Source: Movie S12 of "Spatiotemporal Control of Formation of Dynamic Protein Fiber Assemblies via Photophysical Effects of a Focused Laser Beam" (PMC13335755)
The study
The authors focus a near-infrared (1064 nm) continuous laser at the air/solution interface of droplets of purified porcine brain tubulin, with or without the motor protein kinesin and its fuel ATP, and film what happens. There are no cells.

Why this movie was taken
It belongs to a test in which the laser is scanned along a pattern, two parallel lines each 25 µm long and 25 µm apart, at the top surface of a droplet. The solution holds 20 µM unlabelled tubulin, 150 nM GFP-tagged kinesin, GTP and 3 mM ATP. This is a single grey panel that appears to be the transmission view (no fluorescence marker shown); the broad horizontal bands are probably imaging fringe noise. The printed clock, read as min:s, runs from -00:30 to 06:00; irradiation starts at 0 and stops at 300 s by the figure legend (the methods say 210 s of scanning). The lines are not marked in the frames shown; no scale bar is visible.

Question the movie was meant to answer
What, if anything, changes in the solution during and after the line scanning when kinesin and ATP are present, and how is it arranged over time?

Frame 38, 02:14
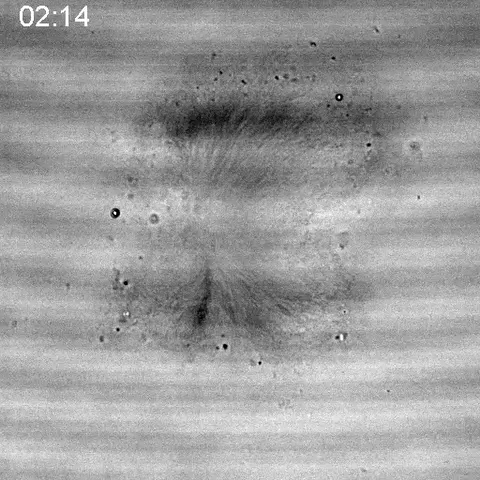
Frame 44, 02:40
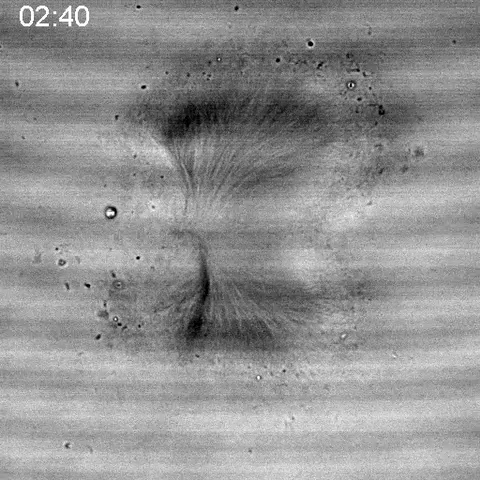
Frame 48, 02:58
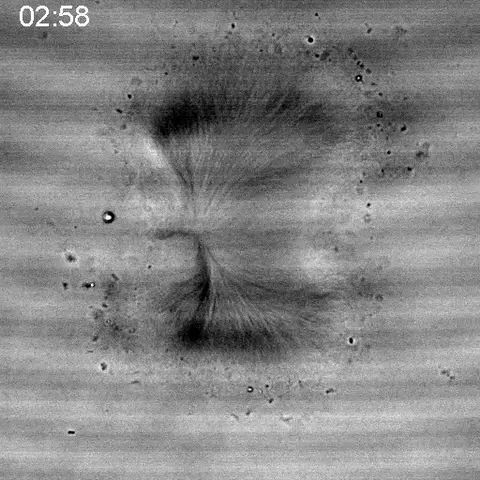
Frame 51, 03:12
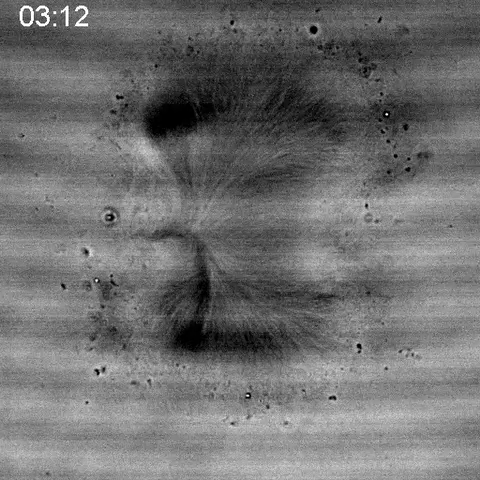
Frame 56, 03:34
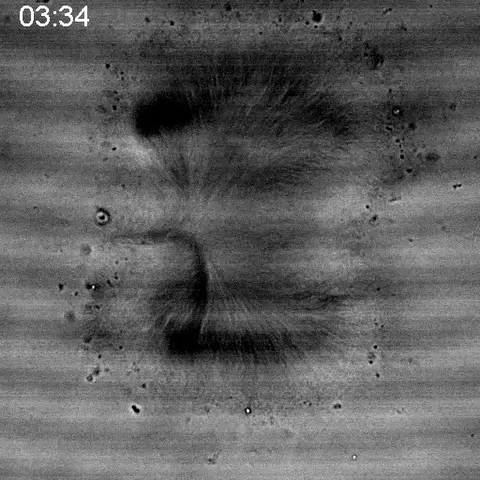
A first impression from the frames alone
Two symmetric scan lines give one off-centre waist that feeds a single bundle out to one side. Seen: from about 02:14 fibres from both lines narrow toward one off-centre point. From 02:27 the lower streak bends there and extends sideways to one side only, parallel to the lines, at roughly 0.15 µm/s until about 03:34 (taking the line spacing as 25 µm). At 05:03 upper fan, stem and side bundle are one continuous array. Known: crosslinked kinesin-microtubule networks can contract, buckle or extend. Inference: two motor-active sheets may couple across the unscanned gap, choose one convergence point by instability, and eject bundled filaments where the fans meet. A converging surface flow with an off-centre stagnation point, or a bias from scan direction or order, could give the same shape.

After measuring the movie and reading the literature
Laser-made microtubule fans focus off-centre and sprout sideways
In one run with fuelled kinesin motors, microtubules grown from two laser-scanned lines reorganised around one off-centre point, and a single motor-rich bundle curved out of the lower line to the left, a symmetry break that the authors already describe.

What cannot be tested comes first: there is one run with ATP and one without, no tracer beads, no polarity label and no reversed scan. The cause of the symmetry break and its side are therefore inference.

The event itself is real in 1 of 1 ATP run, and it is the paper's own result. Fits to fibre direction find no convergence point at 99 s. By 134 s both fans point to nearly one place, near the midline and about 5-9 µm left of the pattern centre, and it persists to 298 s. A dense streak grows from a clump in the lower line at 116-130 s. An arm turned left appears at 161-165 s and is bright in GFP-kinesin, so it is not a transmission artefact.

Three parts of the first reading need correction. The arm's GFP ridge continues into the lower line; the upper waist has only a weak, late signal, so joint feeding is not shown. The quoted 0.15 µm/s matches a fixed brightness threshold (0.16), but the arm brightens strongly; with a relative threshold the tip moves at about 0.07-0.08 µm/s. And network and debris move outward at the imaged plane, with the still point near pattern centre, so a converging flow there is not supported.

The speed test does not favour simple motor-driven extrusion. Arm texture moves at 0.04-0.06 µm/s against 0.02-0.04 beside it, while another analysis found the bundle row slower than other rows in 4 of 5 windows. Outward expansion stretching a bundle already formed could explain much of the lengthening. The arm also stops extending near laser-off, which hints that heating or assembly matters, though the view changes then.

The no-ATP run (0 of 1) keeps near-symmetric fans with no focus in the gap and no arm, and expands more slowly. Motor activity is the likely driver of the reorganisation. One run cannot separate a general instability from a chance clump; 100 kHz switching makes scan order unlikely, tilt is untested.

The authors state that collision modulated fibre orientation, that a single thick bundle grew left from about 150 s, and that this broke the symmetry; Figure 5b shows it. Figure S7 adds only the setup. What remains is measurement: offset, order, mainly lower-line origin and corrected speed. Related patterned networks merge across gaps or bend. Repeating the run many times would be the decisive test.

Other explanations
1. Passive outward expansion carrying and stretching a bundle already formed: about 30% as the main cause of the arm's lengthening. For: checks speeds, all material left of centre drifts left, nearest dark particle at about 0.03 µm/s (x 115 to 93 in 120 s). Against: does not explain the focus, or its absence without ATP. 
2. Converging surface flow with off-centre stagnation point: about 5%. Against: divergence positive in 5 of 5 ATP windows, still point at x 217-241, right of the focus; the tracker recovered a synthetic 2 px shift as 2.08 px. Only the imaged plane was tested; bulk flow is not excluded. 
3. A chance clump or dense early bundle in the lower line fixing site and side (compatible with the main account): about 50%. For: clump at 116-125 s precedes the shared focus. Against: no consistent left excess of line darkness earlier (right half darker or equal at 81-90 s in both lines; lower line left-darker at 59 s). 
4. Instrument bias (tilt, stage, scan order): about 20% for the side. 100 kHz AOD switching makes scan order unlikely. The no-ATP run is not left-biased (right darker in both lines from 72 s in the lower and 81 s in the upper), but is one run. 
5. Imaging artefact: below 2%; both channels show the arm.

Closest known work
Nearest: PMC13335755 itself (opened), same event, already reported. Left as new are only measurements from one run: focus offset 5-9 µm, order of events, mainly lower-line origin, corrected tip speed. 
PMC12136475 (opened): light-patterned microtubule-motor networks merge across gaps below 13-26 µm; same coupling of two active regions; differs: contractile, light-activatable motors, no side bundle. 
PMC9617906 (opened): extensile kinesin-microtubule gels bend in-plane or buckle; differs: clustered motors, flow-aligned stabilised microtubules. 
PMC10165807 (opened): light-patterned bend instability; differs likewise. 
PMC9730755 (opened in part): kinesin-1 clusters bend isolated bundles; not patterned. 
PMC8452819 (abstract only): simulated symmetry breaking of kinesin-driven microtubules in an optical trap.

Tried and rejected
Fast extrusion at 0.15 µm/s: withdrawn, inflated by brightening. Converging flow at the imaged plane: not supported. Early left-heavy deposition: no consistent excess. Equal feeding by the upper fan: not supported, weak late signal remains. Spliced or duplicate frames: none. GFP tip points before 169 s in checks partly pick up a bright particle near x 106; the relative fit for 165-215 s is unusable. First PIV gave no output and was redone with a synthetic-shift control. After laser-off the arm-texture correlations are poor (0.09-0.53) and not interpreted; late no-ATP convergence fits likewise. Searches 16-18, 20, 21, 27, 34, 35 returned nothing closer.

